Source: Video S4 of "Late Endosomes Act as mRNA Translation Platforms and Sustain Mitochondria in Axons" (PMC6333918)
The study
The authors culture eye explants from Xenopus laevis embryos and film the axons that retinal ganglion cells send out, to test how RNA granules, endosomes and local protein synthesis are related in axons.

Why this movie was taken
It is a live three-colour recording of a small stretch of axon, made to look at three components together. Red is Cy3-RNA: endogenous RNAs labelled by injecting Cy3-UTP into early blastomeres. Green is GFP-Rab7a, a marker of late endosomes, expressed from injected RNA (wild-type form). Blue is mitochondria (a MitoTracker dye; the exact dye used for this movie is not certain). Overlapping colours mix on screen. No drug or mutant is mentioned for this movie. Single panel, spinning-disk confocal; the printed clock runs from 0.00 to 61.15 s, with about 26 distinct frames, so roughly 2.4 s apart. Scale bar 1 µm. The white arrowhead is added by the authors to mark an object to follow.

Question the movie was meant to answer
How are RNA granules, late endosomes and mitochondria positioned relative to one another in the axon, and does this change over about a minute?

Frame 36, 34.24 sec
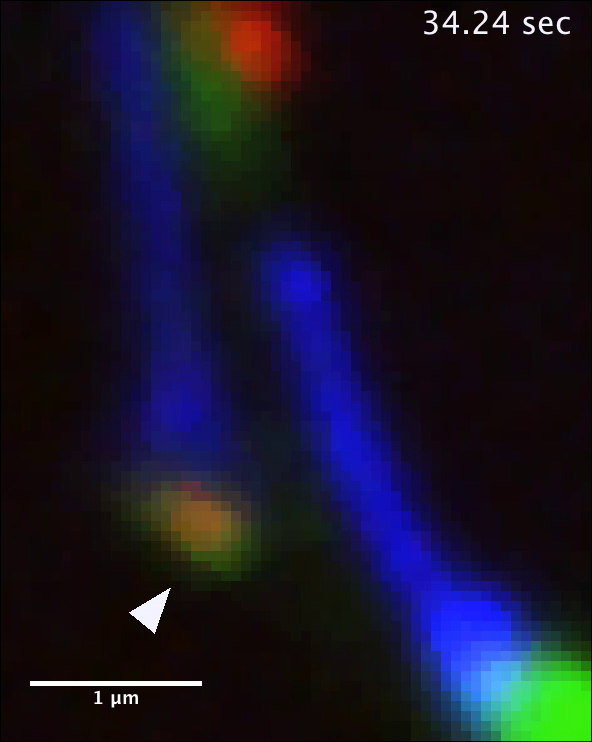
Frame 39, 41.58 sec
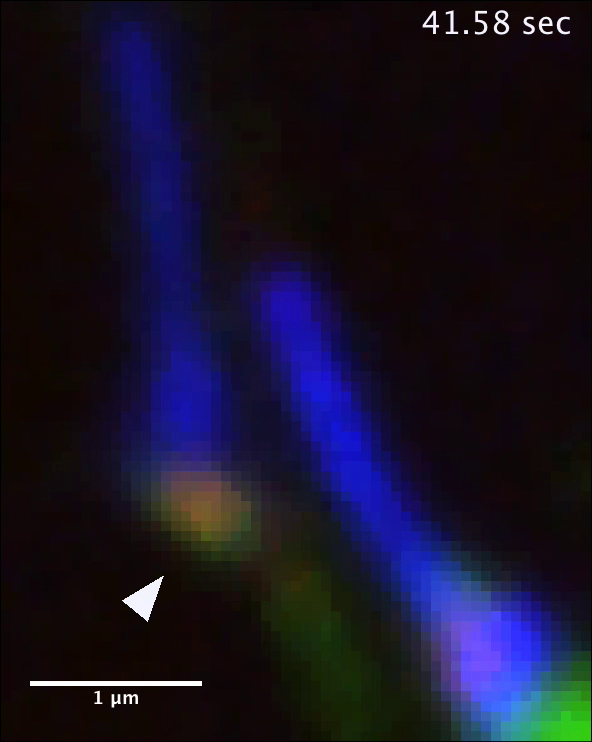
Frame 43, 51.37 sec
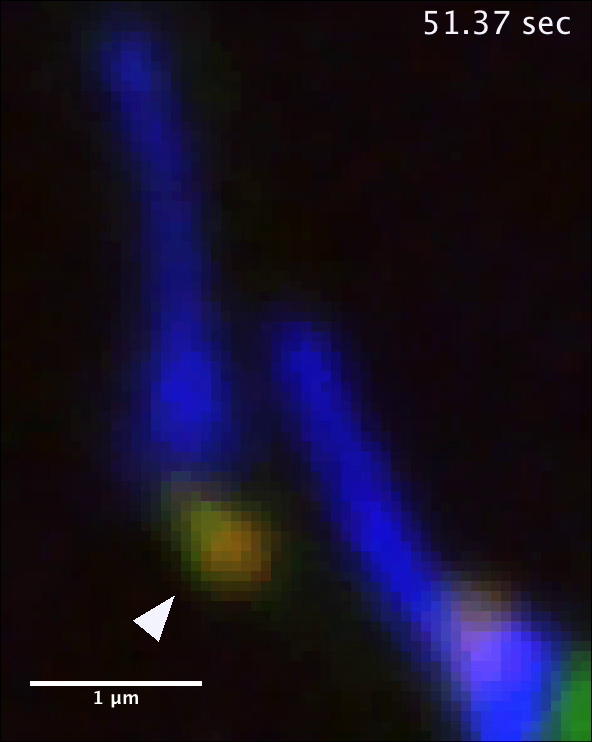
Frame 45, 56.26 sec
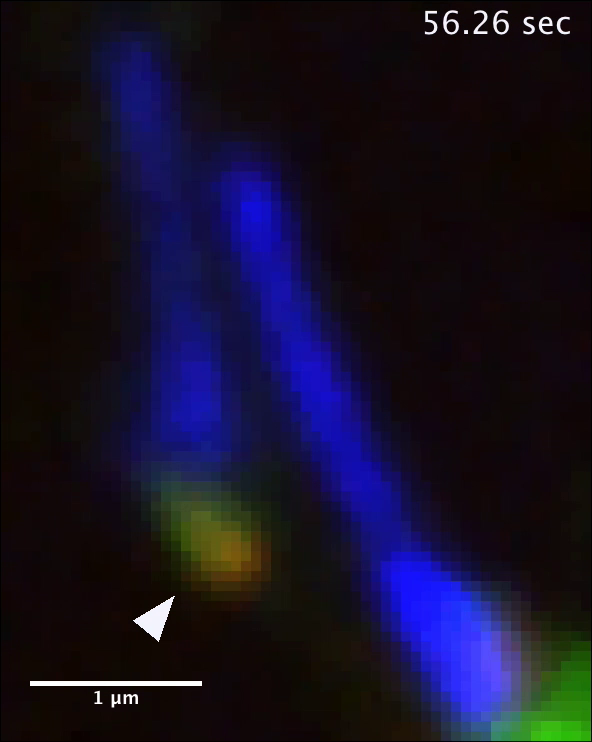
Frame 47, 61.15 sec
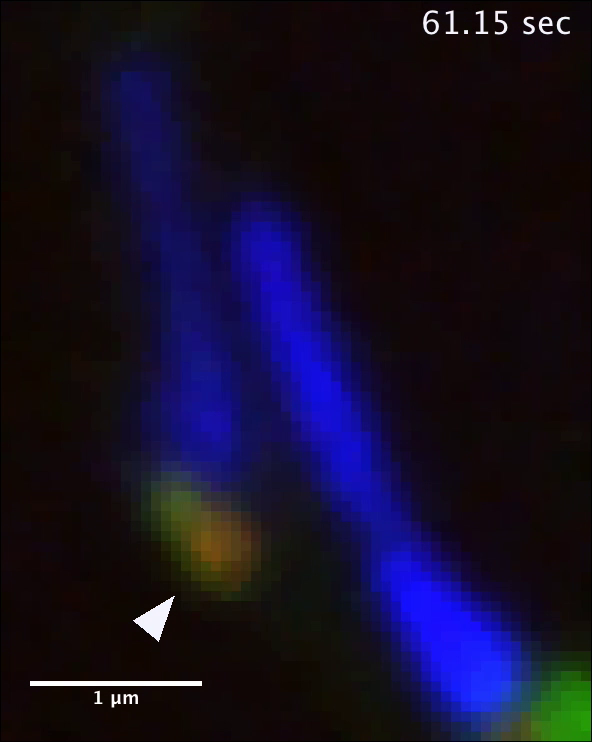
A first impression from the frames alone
A mitochondrial end appears where the travelling RNA–Rab7a endosome turned: fission, retraction or shortening. Seen: up to 31.80 s the fainter mitochondrion runs out of the field. At 34.24 s the travelling RNA–Rab7a pair lies beside it at that edge. By 36.69 s a rounded mitochondrial end is inside the field there, and it moves a few tenths of a micrometre further in by 61.15 s. The opposite end, by the parked pair, stays nearly in place, and its MitoTracker signal looks more compact from 31.80 s on. The mitochondrion therefore seems to lose visible length rather than simply slide. The notes did not report this. Known from other cells: Rab7-positive organelles contact mitochondria and can mark division sites. Inference: the mitochondrion divided just beyond the field near the visiting endosome, or it detached and recoiled. The coincidence is a single event, and the key moment is at the field edge.

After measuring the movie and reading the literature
A shifting mitochondrial end, not a division
The mitochondrial end that seems to appear when an RNA-carrying endosome passes was already there just outside the cropped movie; it moves back and forth and then inward, with no sign of division in the panels shown.

The first reader saw a mitochondrial end enter the field just after an RNA-carrying late endosome passed, and suspected division or recoil. The full recording and matched controls are not available, so any effect of endosomes on the movement remains untested. What can be tested, in one mitochondrion, is whether the visit created this end.

The end is real: it is first inside the field at 36.7 s and lies 0.31 µm inside by 61.2 s. The movie's repeated loop gives matching values. The near end also moves, by about 0.3 µm inward, and brightens, contrary to the first description.

Division is not supported. Source Figure 3G1 shows the same mitochondrion in a wider crop. I matched its panels to movie times by shared features, with a 7.34 s clock offset; that match is inference. In 3 of 3 panels from before the visit the free rounded end is already there, just beyond the movie's crop. In 2 of 2 panels after it, no fragment lies beyond. The authors also state that no fission was seen when late endosomes docked in these axons.

Some measurements go against a purely coincidental reading. By eye in the figure, the end moved outward by 0.26 µm and back again before the visit, with no net change by 26.9 s; all of the net inward movement, about 0.66 µm, came later. In the movie the end moved about 0.2 µm between 31.8 and 36.7 s, spanning the visit, almost paused until 48.9 s, then moved inward at about 0.02 µm/s after a second, fainter pair had reached it. Thus both inward phases lie near visits. Against a causal reading, the inward movement between 12 and 27 s had no visible visitor at that edge, and the first visitor lay 0.4 to 0.7 µm to the side. Two visits to one mitochondrion cannot decide it.

The neighbouring mitochondrion's tip makes comparable or larger excursions, and most mitochondria in these axons are classed as stationary or oscillatory. Reversible lengthwise shortening of rod-shaped mitochondria is established in Xenopus pigment cells (PMC6013701). Tilt, sliding and telescoping of two pieces could each contribute; a single plane cannot separate them. None of the four other movies has a mitochondrial channel.

Seen: a pre-existing end that moves both ways, then inward, while the near half thickens. Untested: the cause. Ordinary mitochondrial movement plus a badly placed crop edge explains the apparent event; division should be dropped.

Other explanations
1. Division just beyond the crop at the visit: about 0.02. Against: free end in 3 of 3 earlier panels, no fragment in 2 of 2 later ones. For: timing. No figure panel samples 27-44 s.

2. Endosome visit triggers retraction or detachment of an existing end: about 0.08, not excluded. For: net inward motion follows 26.9 s; the 31.8-36.7 s step and the 48.9-61.2 s phase bracket or follow 2 of 2 visits. Against: an equal-sized inward move without a visitor; the first visitor is 0.4-0.7 µm aside; part of the shift precedes its arrival at the edge; the end nearly pauses from 36.7 to 48.9 s.

3. Sliding or axon drift: partial contributor. For: neighbour's tip moves the same way from 36.7 to 53.8 s (r = 0.78, n = 8, autocorrelated). Against: near end moves the opposite way; the neighbour jumps back at 56.3 s while this end continues inward.

4. Tilt or focus: can explain some apparent shortening; near blob is blurred and the rod fades (plateau 126 to 86). Not excluded.

5. Two pieces telescoping or fusing: the early gap allows it; not excluded.

6. Splice, loop or compression artefact: rejected.

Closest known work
PMC6013701 (De Rossi 2018; opened), nearest: rod-like mitochondria in Xenopus laevis melanophores shorten lengthwise in about 80% of retrograde runs, without division being needed; one example contracts about 30% and recovers. Same: reversible sub-micrometre length change. Differs: pigment cells, transport runs of known direction; here an axon, one mitochondrion, direction unknown. Nothing mechanistically new is left.

PMC6333918 (source; opened): shows this object in Figure 3G1; reports no fission at docking.

PMC7985376 (opened): mitochondria-lysosome contacts in human neuron axons, about 112 s on average.

PMC8429648 (abstract only): lysosomes at mitochondrial division sites; precedent for the first reader's idea, not matched here.

PMC9314359 (abstract only): forced contact induces fission. PMC6258764 (abstract only): MFF keeps axonal mitochondria short. Wong 2018 was not opened.

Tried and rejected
My first draft called the retraction steady and begun before the visit; rejected, because the figure shows outward then inward motion with no net change by 26.9 s, and the movie shows a step, a pause and a second phase. Ridge kymograph: texture too variable to separate sliding from compression. Edge fits before 31.8 s: unconstrained. Automatic red/green peaks were sometimes captured by the neighbour or crop edge. Integrated dye as proof of conservation: confounded by overlap, focus and bleaching. Direct matching of figure and movie clocks failed; a 7.34 s offset fits. Figure files were unavailable for pixel analysis.

